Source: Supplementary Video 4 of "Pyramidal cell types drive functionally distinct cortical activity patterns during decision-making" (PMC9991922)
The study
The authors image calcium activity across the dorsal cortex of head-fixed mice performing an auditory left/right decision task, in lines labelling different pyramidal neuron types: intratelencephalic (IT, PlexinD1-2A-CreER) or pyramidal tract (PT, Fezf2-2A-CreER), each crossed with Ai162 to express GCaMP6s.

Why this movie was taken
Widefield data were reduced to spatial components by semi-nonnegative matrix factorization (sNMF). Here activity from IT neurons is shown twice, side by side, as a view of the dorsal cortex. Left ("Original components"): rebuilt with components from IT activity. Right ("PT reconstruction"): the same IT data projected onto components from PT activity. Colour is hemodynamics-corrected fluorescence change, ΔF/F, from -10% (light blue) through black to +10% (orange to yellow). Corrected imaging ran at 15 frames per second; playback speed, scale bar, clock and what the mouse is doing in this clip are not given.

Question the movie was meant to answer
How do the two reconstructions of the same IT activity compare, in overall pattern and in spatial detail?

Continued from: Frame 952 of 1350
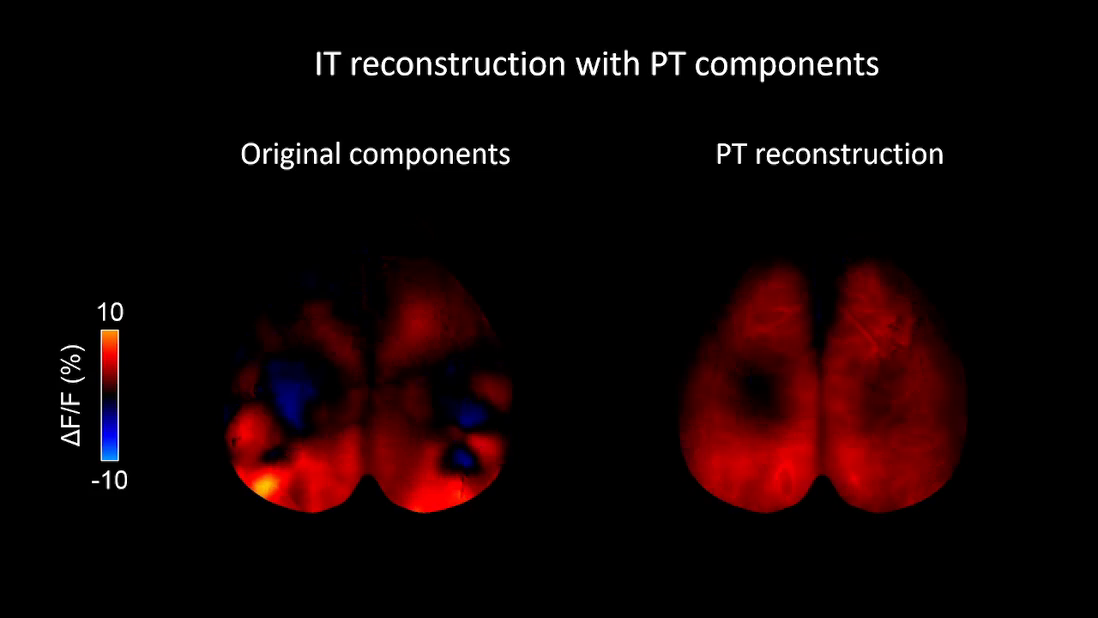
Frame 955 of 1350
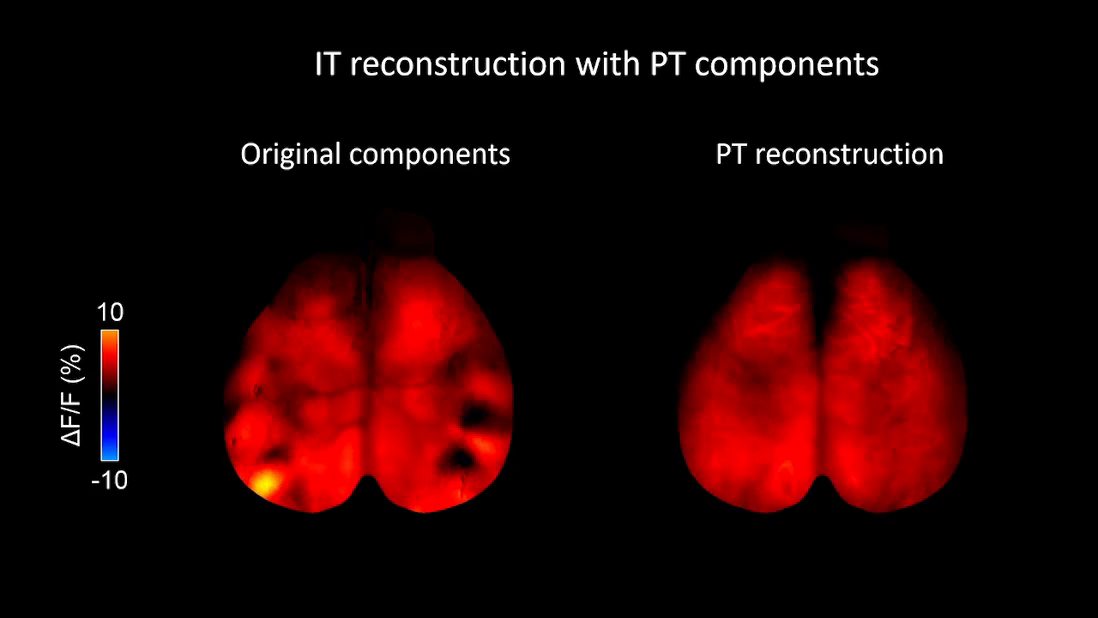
IT activity now becomes almost cortex-wide, rising within three frames. The parietal trough climbs from about -3% to +2%, and frontal and sensorimotor cortex strengthen in both hemispheres, most in the one opposite the trough. Posterior cortex, already active, gains less. The two small lateral pockets in that other hemisphere rise only to baseline, and the posterior-lateral peak persists, so the surge seems to be added to the local IT pattern rather than replacing it. The rise comes about 275 frames after this clip began; the previous clip's surge came about 265 frames after its own start. Such regularity favours an event at a set point of the trial, such as the response, though behaviour is not shown. In other mice, cortex-wide activity precedes a wheel-turn choice (PMC8324299). Some motion or blood-flow signal may contribute, as vessel-like lines sharpen too.

The PT components show the same broad surge, and both panels now display the same moment. The dim parietal spot has filled in, but so has the IT trough, so broad patterns agree. The two pockets and the posterior-lateral peak are still missing from the PT version, which makes them good evidence for local IT territories that PT components lack.

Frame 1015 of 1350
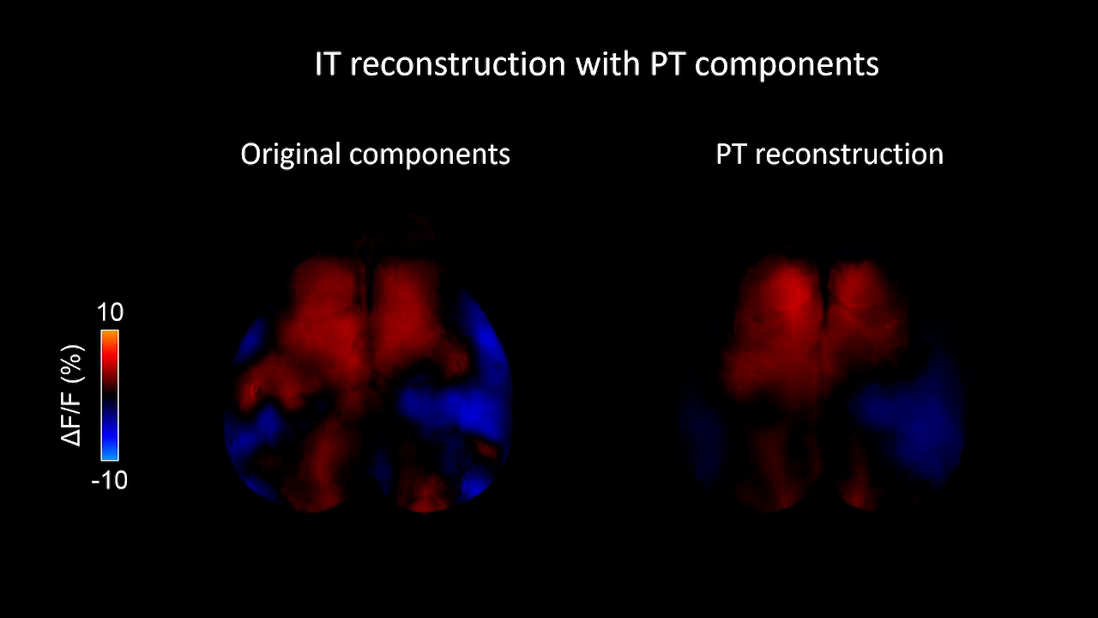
The IT surge grows, peaks, then collapses, slowly at first and then quickly, spreading outward from a territory that barely joined it. Parietal and somatosensory IT neurons in the hemisphere that held the trough pass +10% most strongly, and frontal cortex opposite rises too. The rear lateral pocket fills, while the front one only weakens, then falls below baseline first and expands into a broad parietal-lateral trough. This surviving pocket lies where the lateral, probably auditory, focus stood earlier in the clip. Movement could explain both: a movement bout with uneven sensory feedback for the surge, and reduced auditory activity for the pocket, since auditory cortex is on average suppressed during locomotion in other work (PMC10499203). Behaviour is not shown, and GCaMP6s decay blurs the offset. Probable retrosplenial cortex dips as the surge fades. Lateral cortex drops last on the peak side, leaving weak frontal, somatosensory and posteromedial activity.

The PT components follow the surge, its asymmetry and the frontal remnant. They place the peak further back, miss the early pocket and retrosplenial dip, and round the final trough, losing a small active island and the frontal-lateral decreases. The pocket that filled was transient, but the surviving one supports a separate IT territory.

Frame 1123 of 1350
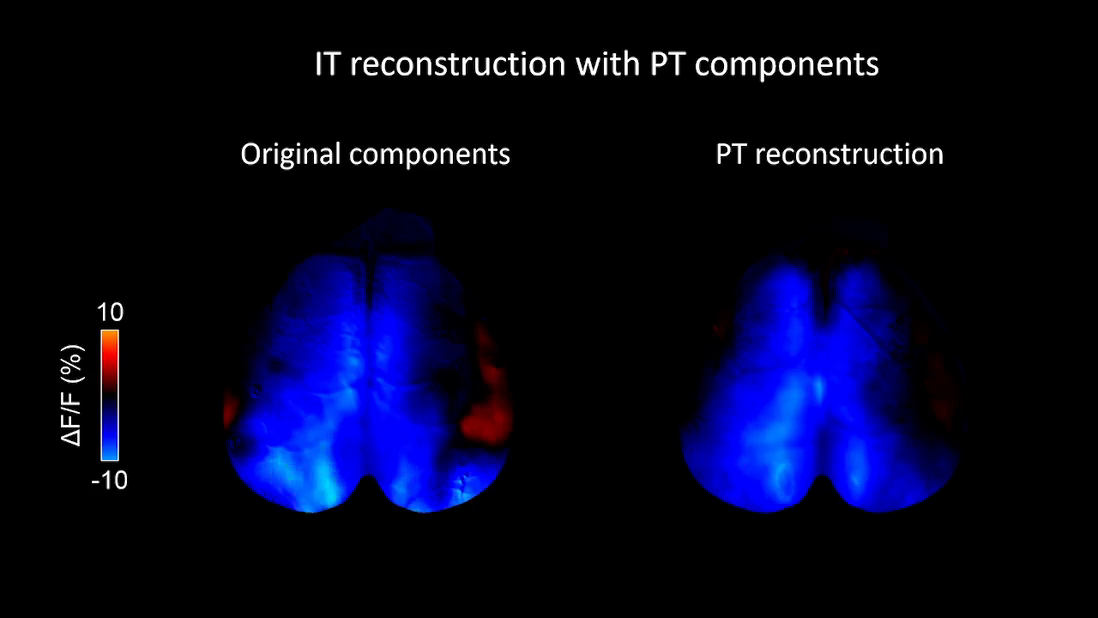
IT activity finishes draining from frontal cortex, then a third cut brings in a new clip in which only small, shifting territories stay active. Before the cut, paired parietal troughs deepen, while a posterior-lateral, probably visual, patch strengthens in the hemisphere that held the broad trough, beside a small somatosensory island. Both vanish between frames 1054 and 1057 because the clip changes, about 375 frames after the last cut, and not because IT activity moved.

The new clip opens with posterior cortex low on both sides and a parietal focus in the other hemisphere, which fades. Posterior-lateral and lateral activity then appears on the opposite side, joined briefly by two weak retrosplenial foci. Only lateral, probably auditory, foci outlast a final fall of most of the cortex. Low arousal or absence of movement could lower the background while local sensory input persists; neither is shown. Vessel-like lines suggest that blood flow or motion adds to the deepest drop.

The PT components follow the frontal remnant, the general decline and the parietal focus, though rounded. They lose the island, reduce the posterior-lateral and auditory patches to traces, and shift the deepest final trough toward the midline. Low shared activity thus again exposes IT-specific territories.

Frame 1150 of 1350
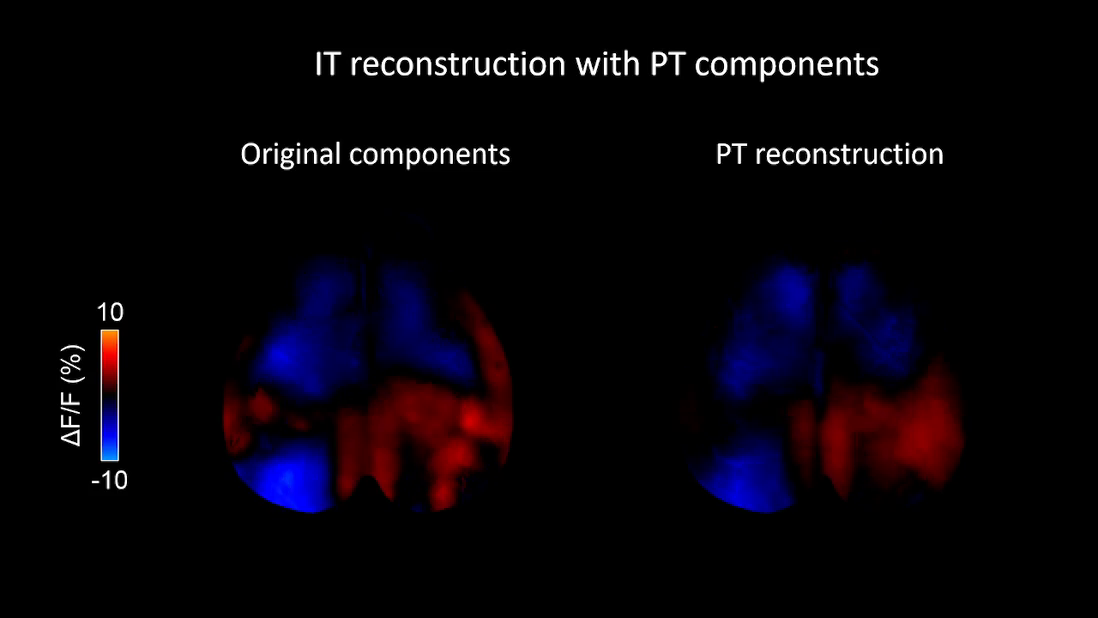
IT activity restarts in posterior cortex from the few territories that had stayed active. The broad low state first holds, and the posterior-lateral trough beside the stronger lateral, probably auditory, focus deepens to the scale limit. That focus then strengthens and gains a second focus behind it, while probable retrosplenial cortex climbs to baseline and above. Parietal and posterior activity joins them across this hemisphere almost at once. The opposite visual zone stays deeply low, with only small lateral and parietal islands active in front of it. A lateral focus thus leads again, but retrosplenial and parietal cortex rise nearly together, so the earlier lateral-to-retrosplenial-to-parietal order recurs only in part. It also comes sooner after the start of its clip, about 90 frames against 120 to 145. A sound could still trigger it, but no stimulus is shown. Vessel-like lines fade as the low state lifts, supporting a blood-flow or motion contribution to its depth.

The PT components follow the retrosplenial rise, even overstating it early, and the final one-sidedness. They lose the auditory focus during the low state, miss the deep trough beside it, then merge the posterior foci and drop the opposite islands and the forward lateral strip.

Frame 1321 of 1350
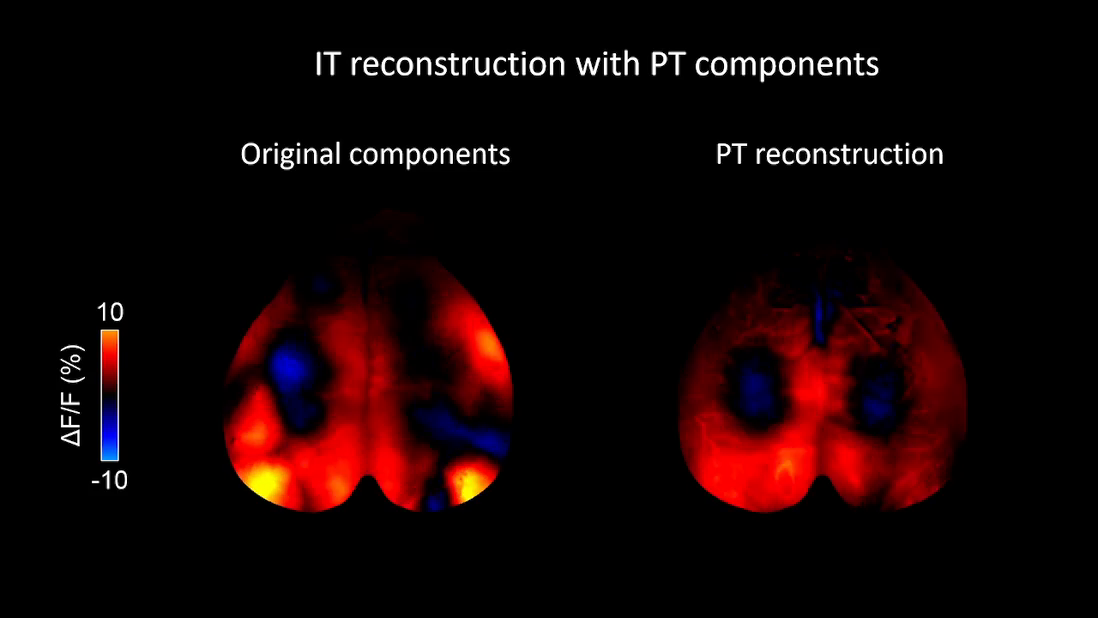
IT activity settles into paired parietal territories, joins a broad activation, then runs through a front-back split into another broad activation. Probable retrosplenial cortex falls as the parietal islands form. Both islands then pass +10% as most of the cortex rises, about 150 frames after the clip began; parietal cortex peaked at a similar point of the two previous clips, which fits an event in the trial. The islands outlast that activation while retrosplenial cortex drops deeply, and give way to paired visual patches. Retrosplenial cortex later joins these while sensorimotor cortex sinks. Finally, activity rises widely and posterior-lateral, probably visual, foci exceed +10%. The remaining troughs lie where the decrease had been deepest, so broad drive probably adds to local differences. Movement followed by quiet, then renewed arousal, could fit; behaviour is not shown.

The PT components follow the parietal pair and reproduce the split best. They smooth the islands, largely lose the lateral frontal strips, and finally turn differently shaped troughs into a rounded, nearly symmetrical pair while missing the lateral peaks. Both panels show the same moment here, so this difference is spatial. Broad organisation shared with finer IT territories thus persists.

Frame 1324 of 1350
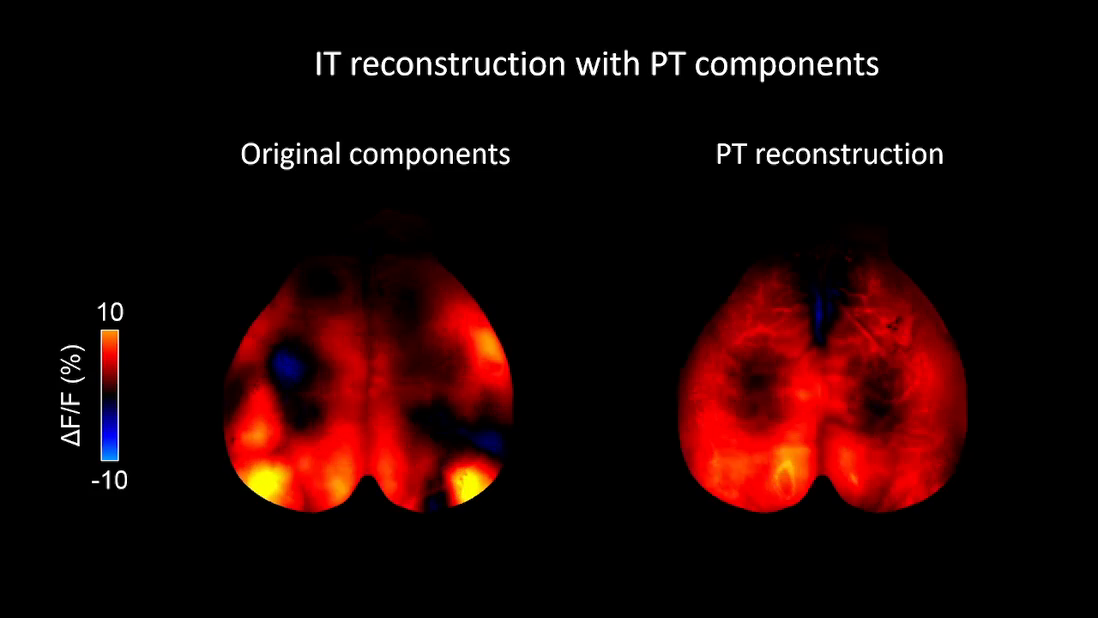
IT neurons keep almost the same pattern while broad activity edges upward over three frames, from a mean of about +2.5% to +3.5%. The parietal trough in one hemisphere shrinks to a small core at about -3%, and the oblique lateral trough opposite becomes shallower. The posterior-lateral, probably visual, foci stay above +10%, and the lateral frontal focus persists. A modest arousal- or movement-related drive added to stable local differences would fit, though behaviour is not shown.

The PT components seem to change far more: their paired parietal troughs rise to about baseline or above, the surrounding cortex strengthens, and their highest peak forms in medial posterior cortex rather than at the lateral IT foci. Much of this is display timing, because the PT panel has now reached an imaging frame that the original has not. The rounded trough pair was compared at the same moment and remains a real mismatch; the filled troughs here should not be counted as one. The low frontal midline strip, absent from the original, is probably vessel-related.

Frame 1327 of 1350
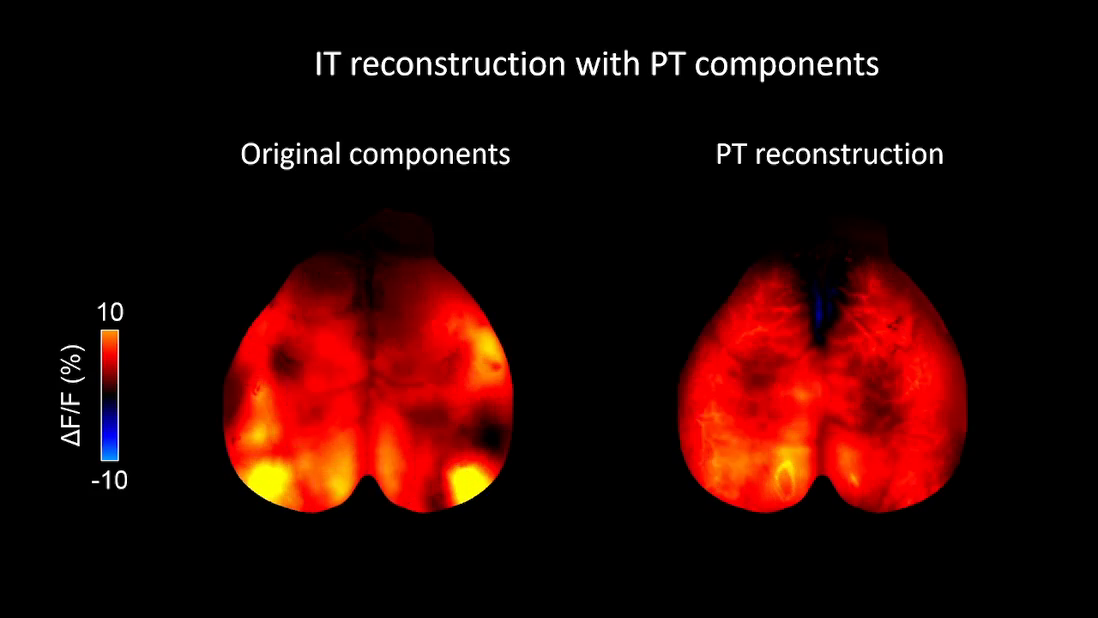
IT activity now becomes almost cortex-wide, as the broad drive that was only edging upward strengthens within three frames. The parietal trough climbs from about -3% to +2%, and the oblique lateral trough opposite fills from its medial end, leaving one near-baseline pocket at the lateral edge. Frontal cortex rises too, and the lateral frontal focus strengthens and widens. Because peaks and former troughs keep their places, a shared drive seems to be added to local differences, as in the earlier surge. This is the third clip in which a surge comes about 265 to 280 frames after the start, so an event fixed in the trial, probably with movement, is the likeliest source, though neither is shown. Vessel-like lines sharpen as well, so blood flow or motion may contribute.

Both panels again show the same moment, and the PT components match the broad activation, including strong medial posterior cortex, where paired IT foci strengthen. What they still lack are the posterior-lateral and lateral frontal peaks and the lateral pocket, which is near baseline in IT neurons but about +5% in the PT version. These are the better evidence for finer IT territories.

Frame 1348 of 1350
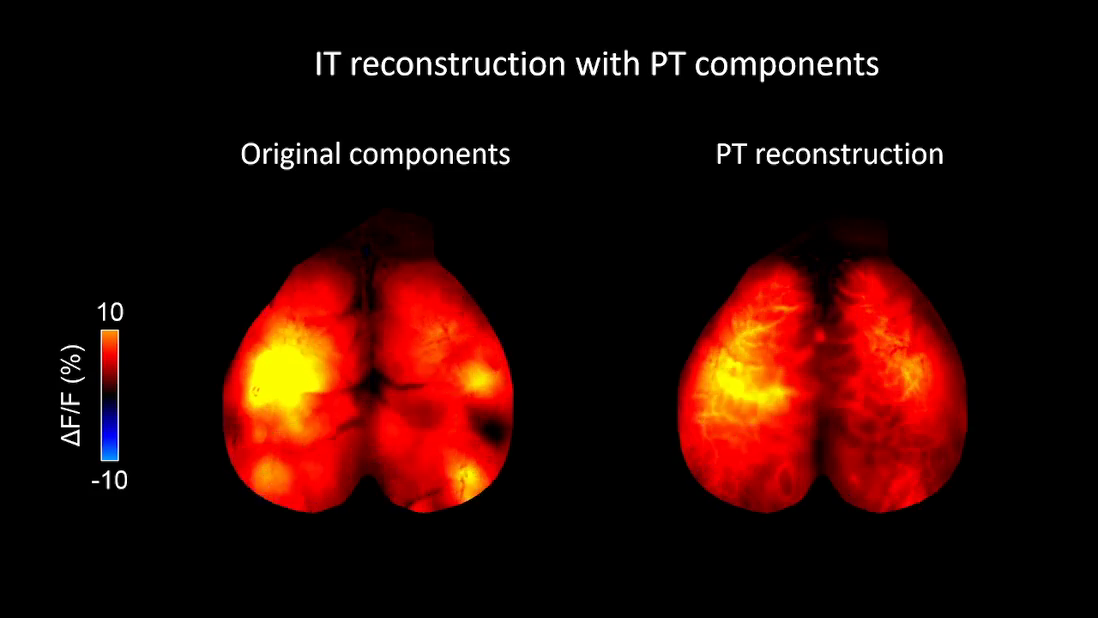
IT activity shifts forward from visual-type foci into a one-sided sensorimotor peak. The hemisphere that held the parietal trough fills it, then passes +10% over a broad, probably somatosensory and parietal, territory centred there. The former trough thus becomes the maximum, so the drive does not simply add to fixed local differences. Medial posterior foci fade as this peak builds; the posterior-lateral foci fade later, first on the peak side. Lateralised movement or touch following broad arousal could drive this, though behaviour is not shown. The lateral pocket opposite lifts slightly and then drops back toward baseline. It lies at the probable auditory site, as did the low spot in earlier surges, so auditory IT neurons may be left out of, or held down during, these surges.

The PT components follow the forward shift, the asymmetry and the peak. They still reshape the compact IT peak into an irregular band, spread the opposite lateral focus, miss the posterior-lateral foci, and fill the pocket to about +5%. The movie thus ends with the broad IT pattern well captured by PT components and the finer IT territories poorly captured.

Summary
IT neurons link cortical areas, the two hemispheres and the striatum, and GCaMP6s reports their pooled activity over roughly a second. With no clock given, I use frame numbers. The movie joins four clips, cut at about frames 305, 680 and 1055. The complete clips last about 375 frames and the vessels do not change, so these are probably trials of one mouse. The drop at 304–307 and the switches at 679–682 and 1054–1057 are edits, not IT responses. Within clips, activity alternates between local territories, front-back splits and cortex-wide surges. It begins as a split (1), and a sensorimotor surge follows (217). The second clip starts low, shows lateral foci (388), then a split (508), one-sided activity (565) and a surge (574). The third runs from paired parietal territories (853) through visual-type activity to a surge (952–1015). The fourth passes a deep low (1123) and a one-sided posterior restart (1150) to a one-sided sensorimotor peak (1348). In the three clips whose start is seen, the surge rises 265–280 frames after it, which suggests a fixed trial event, probably involving movement; behaviour is not shown.

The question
The movie answers this well for one mouse. PT components reproduce the broad IT pattern and lose its local detail. Where both panels show the same moment, their maps correlate at about 0.85, best in the front-back split (0.95) and worst during surge onsets (about 0.7 to 0.8). After smoothing over about a twentieth of the brain's width, the PT version accounts for about 96% of the displayed IT signal. It accounts for only about a fifth of the remaining local detail, whereas the same IT session shown in the paper's example movie recovers most of it. The PT version weakens posterior-lateral foci (1, 565), rounds the parietal pair and drops its lateral arms (853), erases small islands (1150) and fills the lateral pocket (1348). Its vessel-like lines match the PT example mouse and are not neuronal detail. The PT panel runs up to one imaging frame ahead, so some brief differences (304, 952, 1324) are only timing. IT territories therefore seem finer than, and differently bounded from, PT territories. Because the components come from another mouse, animal or alignment differences remain possible; a reverse projection, or IT components from other mice, would separate these.

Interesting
First, activity twice passes from lateral, probably auditory, cortex through retrosplenial to parietal cortex (409–427, 805–826); later a lateral focus leads but the other two rise together (1117–1153). This could be a common recruitment route, perhaps sound-triggered. My confidence is moderate for the lateral lead and low for the full order and the cause. Aligning activity to sounds, then silencing auditory or retrosplenial cortex, would test it.

Second, the hemispheres can take opposite signs (565, 1150) despite callosal IT axons, suggesting that lateralised input can outweigh interhemispheric coupling. I am confident of the asymmetry but unsure of the cause. Tracking limb, whisker and eye movements on each side, and silencing callosal axons, would test it.

Third, a small lateral pocket stays near baseline in the surges of all four clips (220–301, 595–613, 976–991, 1327–1348), at the site of the lateral foci seen before surges. If this is auditory cortex, movement may hold it down: auditory cortex is on average suppressed during locomotion (PMC10499203). PT components fill the pocket each time. My confidence is good for the position and low for the cause, because area borders, vessels or the component fit could matter. Mapping auditory cortex with tones, then two-photon imaging of IT neurons and interneurons there during movement, would test it.

